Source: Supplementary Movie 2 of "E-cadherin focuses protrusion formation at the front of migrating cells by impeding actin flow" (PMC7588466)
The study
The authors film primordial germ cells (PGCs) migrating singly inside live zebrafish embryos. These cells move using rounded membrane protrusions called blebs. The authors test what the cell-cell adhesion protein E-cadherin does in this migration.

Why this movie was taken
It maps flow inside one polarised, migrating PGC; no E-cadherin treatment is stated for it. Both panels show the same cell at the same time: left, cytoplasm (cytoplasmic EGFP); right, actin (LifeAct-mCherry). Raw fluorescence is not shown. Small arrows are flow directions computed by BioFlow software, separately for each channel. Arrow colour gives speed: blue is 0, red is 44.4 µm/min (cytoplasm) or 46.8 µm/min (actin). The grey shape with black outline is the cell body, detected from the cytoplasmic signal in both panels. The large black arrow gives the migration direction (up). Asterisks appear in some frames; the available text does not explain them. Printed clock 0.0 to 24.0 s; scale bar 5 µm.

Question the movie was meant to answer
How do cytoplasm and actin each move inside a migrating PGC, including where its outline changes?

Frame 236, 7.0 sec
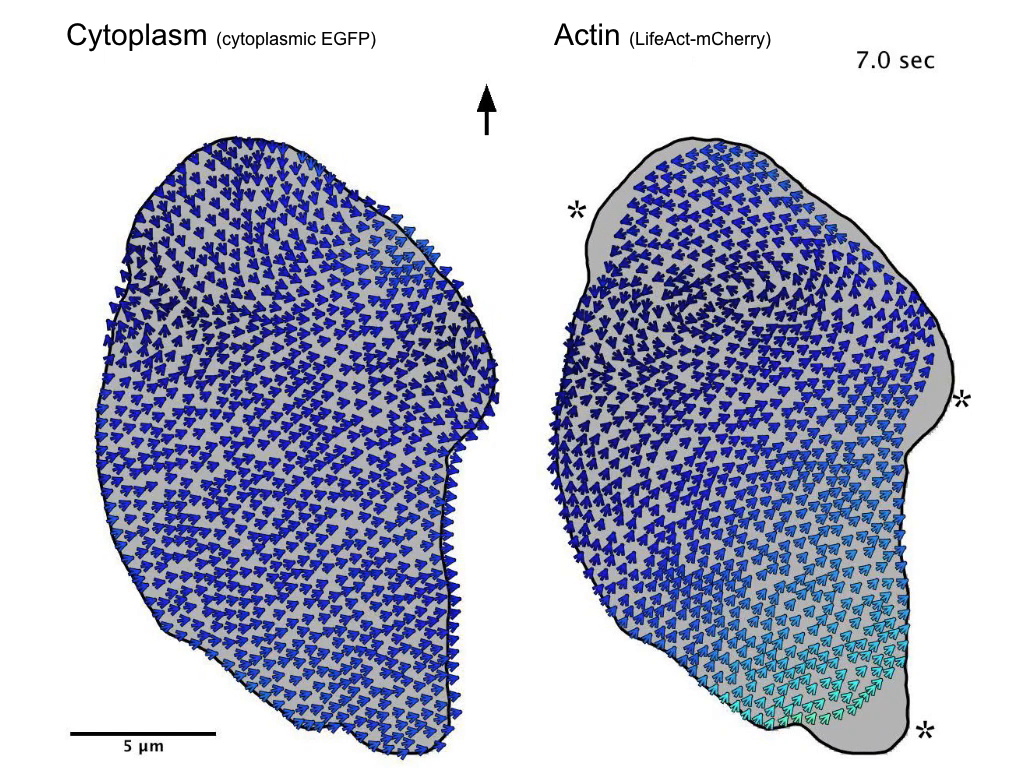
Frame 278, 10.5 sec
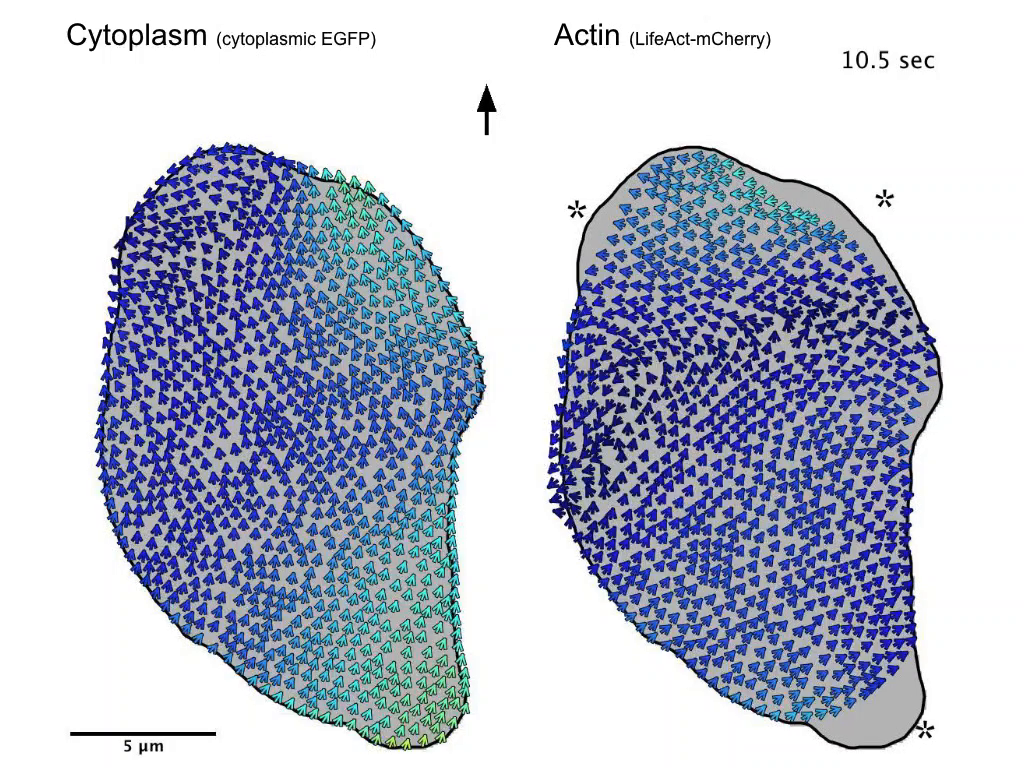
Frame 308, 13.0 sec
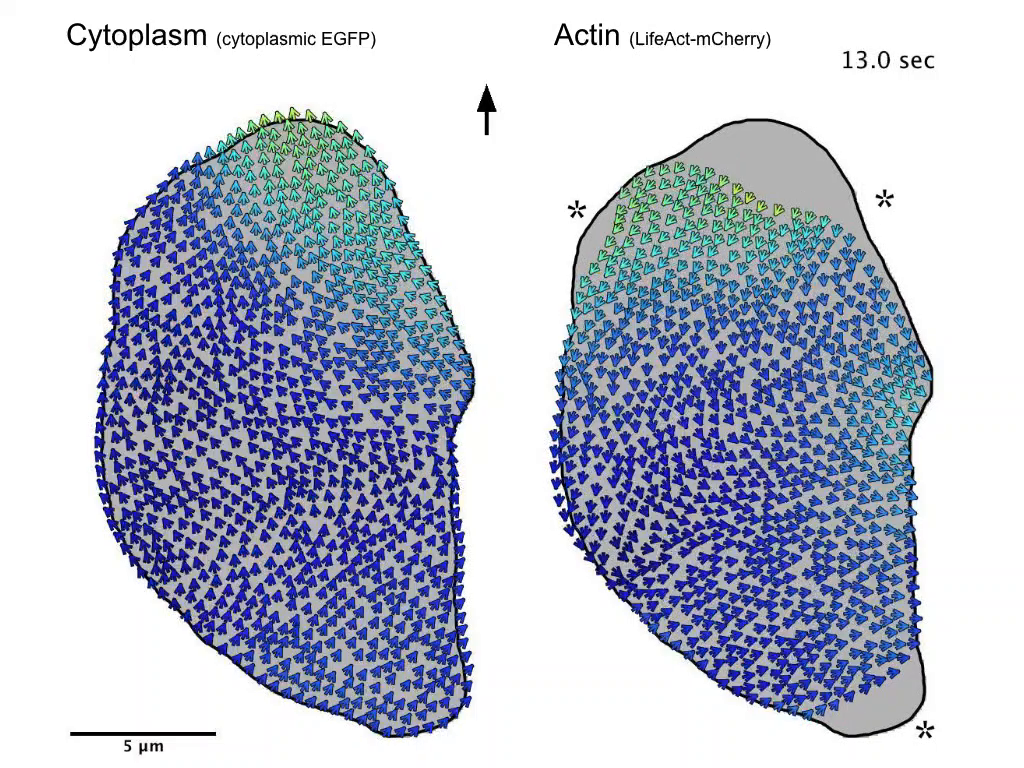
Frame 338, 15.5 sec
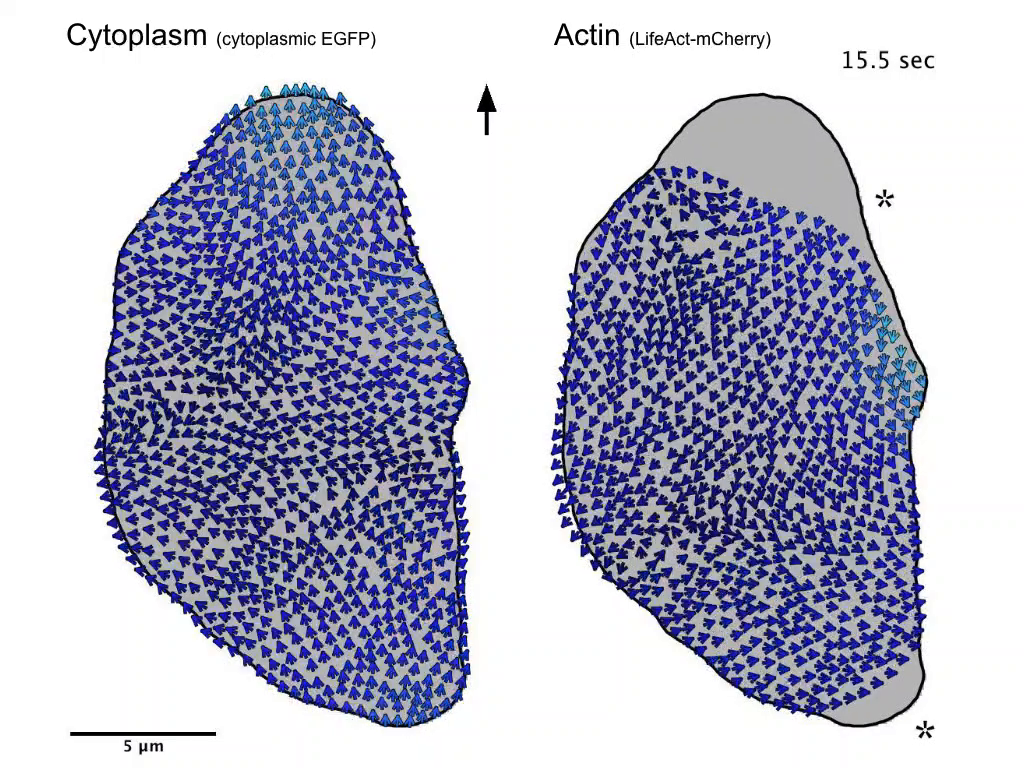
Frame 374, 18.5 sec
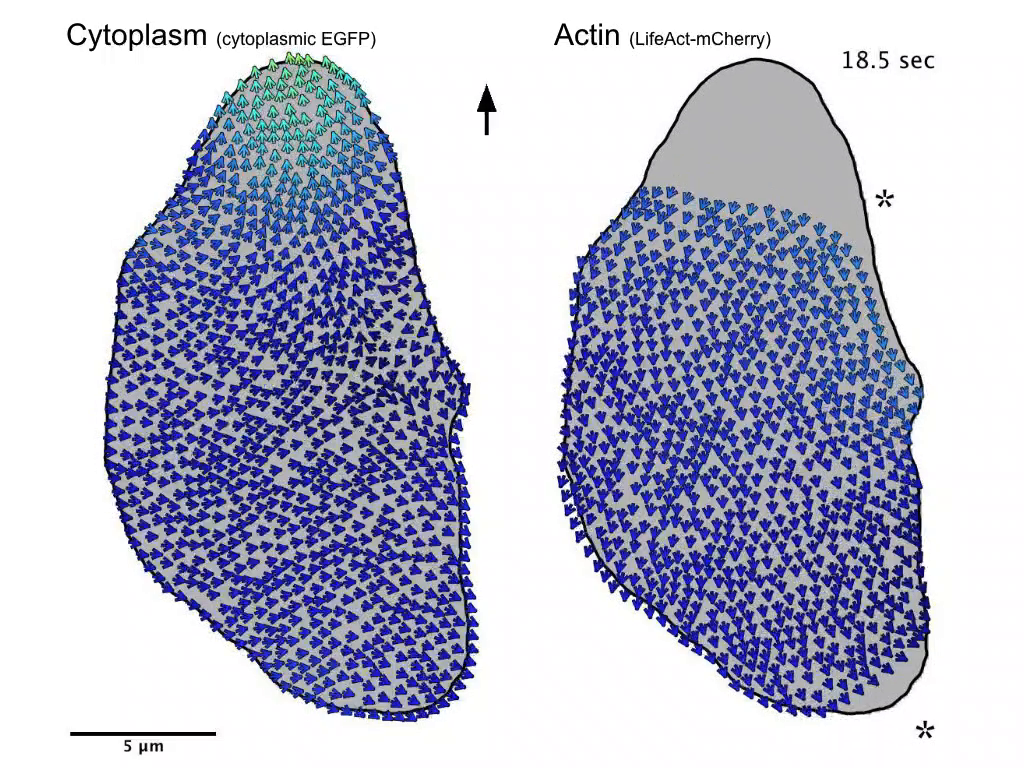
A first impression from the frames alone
Actin leaving the winning bleb runs into the losing left-shoulder bleb, which then refills. Seen: at 12.5 s the fastest actin in the movie lies at the front left, heading left and rearward from the leading bleb's base. The left-shoulder gap then shrinks, and its asterisk is gone by 14.5 s. Inference: cortex stripped from one bleb may be delivered to the competing site and close it, so the opening of one front would mechanically silence another. This would be a direct link between the two sites, different from competition for pressure.

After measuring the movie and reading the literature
Actin burst not shown to refill neighbouring bleb
In one zebrafish germ cell, actin flashed sideways towards an older actin-poor rim as a front bleb opened, but the actin edge at that rim barely moved during the flash and advanced mostly after it, so delivery of actin from one bleb to the other is not shown.

The deciding tests, marked actin and raw actin intensity at the shoulder, cannot be run: this movie shows only computed arrows, for one cell and one event.

A germ cell that moves by blebs can carry more than one patch where membrane has separated from its actin layer. Here a right-front bleb opens at about 11.5-12.5 s while an older, thin actin-poor rim sits on the left shoulder. The first reader proposed that actin stripped from one site closed the other.

The sight is real. Arrow orientation was checked on cytoplasm streaming into the bleb. At 12.5 s front-left actin averages 37 µm/min, leftward and rearward, the fastest in that zone between 0 and 19.5 s. The shoulder gap falls from 0.69 µm at 12.5 s to zero at 16 s, and its asterisk disappears between 14.0 and 14.5 s.

The link fails a simple transport test. From 11.0 to 13.5 s the flow predicts 0.65 µm of leftward travel of the actin edge; it moved 0.06 µm. The edge advanced 0.39 µm from 13.5 to 16 s, when flow could account for only 0.13 µm, and the outline moved inward another 0.17 µm. Earlier leftward pulses came while the gap was widening. The one other closing gap, on the right flank, shrank from 1.09 to 0.21 µm between 6 and 11.5 s with almost no rightward flow.

Some results point the other way. From 9 to 11 s edge advance matched flow (0.14 against 0.15 µm). Flow correlates weakly with edge advance one second later (r=0.35, p=0.03, one of seven lags, uncorrected). Part of the right-flank closure coincides with the new bleb starting, so it is not a clean control. In raw images of one E-cadherin-depleted cell, judged by eye, one of two older blebs gained its rim before its neighbour opened, and the other as or after it opened.

I favour, at about 65%, two ordinary events close in time: actin displaced from an opening bleb, and local cortex rebuilding helped by shape change. Both mechanisms are inferred. Optical flow may exaggerate the burst. Delayed reinforcement by delivered actin is not excluded.

The paper already presents the burst: Fig. 2e uses the 12.5 s frame, and the text says actin flows away from the forming protrusion. The passages read do not discuss the shoulder. Cortex re-formation late in bleb expansion is reviewed in PMC9337749. My searches found no report of one bleb closing another by actin delivery, and this movie does not establish one.

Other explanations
1. Delivery of stripped cortex closes the shoulder (first reader), about 12%. For: direction, order, r=0.35 at +1 s, edge and flow agreeing over 9-11 s. Against: edge moved 0.06 of the predicted 0.65 µm in the burst; later flow supplied at most 0.13 of the 0.39 µm edge advance; earlier pulses came with gap growth. Not excluded: delayed action of delivered actin or myosin.
2. Competition for pressure or volume as main cause, about 13%. For: shoulder outline moves inward from about 12.5 s as the leading bleb inflates; the right-flank gap also shrank as that bleb started; PMC6391022 reports inflation at constant cell volume (abstract). Against: inward motion gives 0.17 of 0.55 µm of closure; the rest is actin-edge advance.
3. Mask artefact (actin-contour thresholding) as sole cause, about 10%. For: gap is near arrow spacing, raw actin is absent. Against: closure is sustained from 13.5 to 16 s and stays near zero to 19.5 s.

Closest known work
Nearest, opened: PMC7588466 (source; passages and Fig. 2): same movie, same 12.5 s burst, reported as actin flowing away from a forming bleb. Left as new: only the sideways direction towards, and later filling of, a second actin-poor rim, seen once and without a shown causal link.
PMC9337749 (review; passages opened): cortex reforms under the bleb membrane towards the end of expansion and can drive retraction; retrograde flow carries linkers such as ezrin rearward in zebrafish germ cells. Same rebuilding and transport ideas; differs because transport is to the cell back, not a competing bleb.
PMC6391022 (abstract only): cytoplasm redistributes at constant volume during bleb inflation in these cells.
PMC4632591 (abstract only): cortex remodelling and membrane shrinkage in bleb retraction.
PMC5569094 (abstract only): the BioFlow method.

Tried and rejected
Two arrow-direction methods (hull/mass offset, third-moment skew) failed visibly and were dropped. Single-arrow template matching flipped some arrows and was replaced by locally pooled matching. The first colour-to-speed lookup read too low and was replaced by hue. A shoulder gap area was rejected because it included the leading bleb's gap after 14 s. Arrowhead reversal and irregular or spliced frames were checked and not found. Calling the right flank a clean no-neighbour control was withdrawn, because part of its closure coincides with the right-front bleb starting.

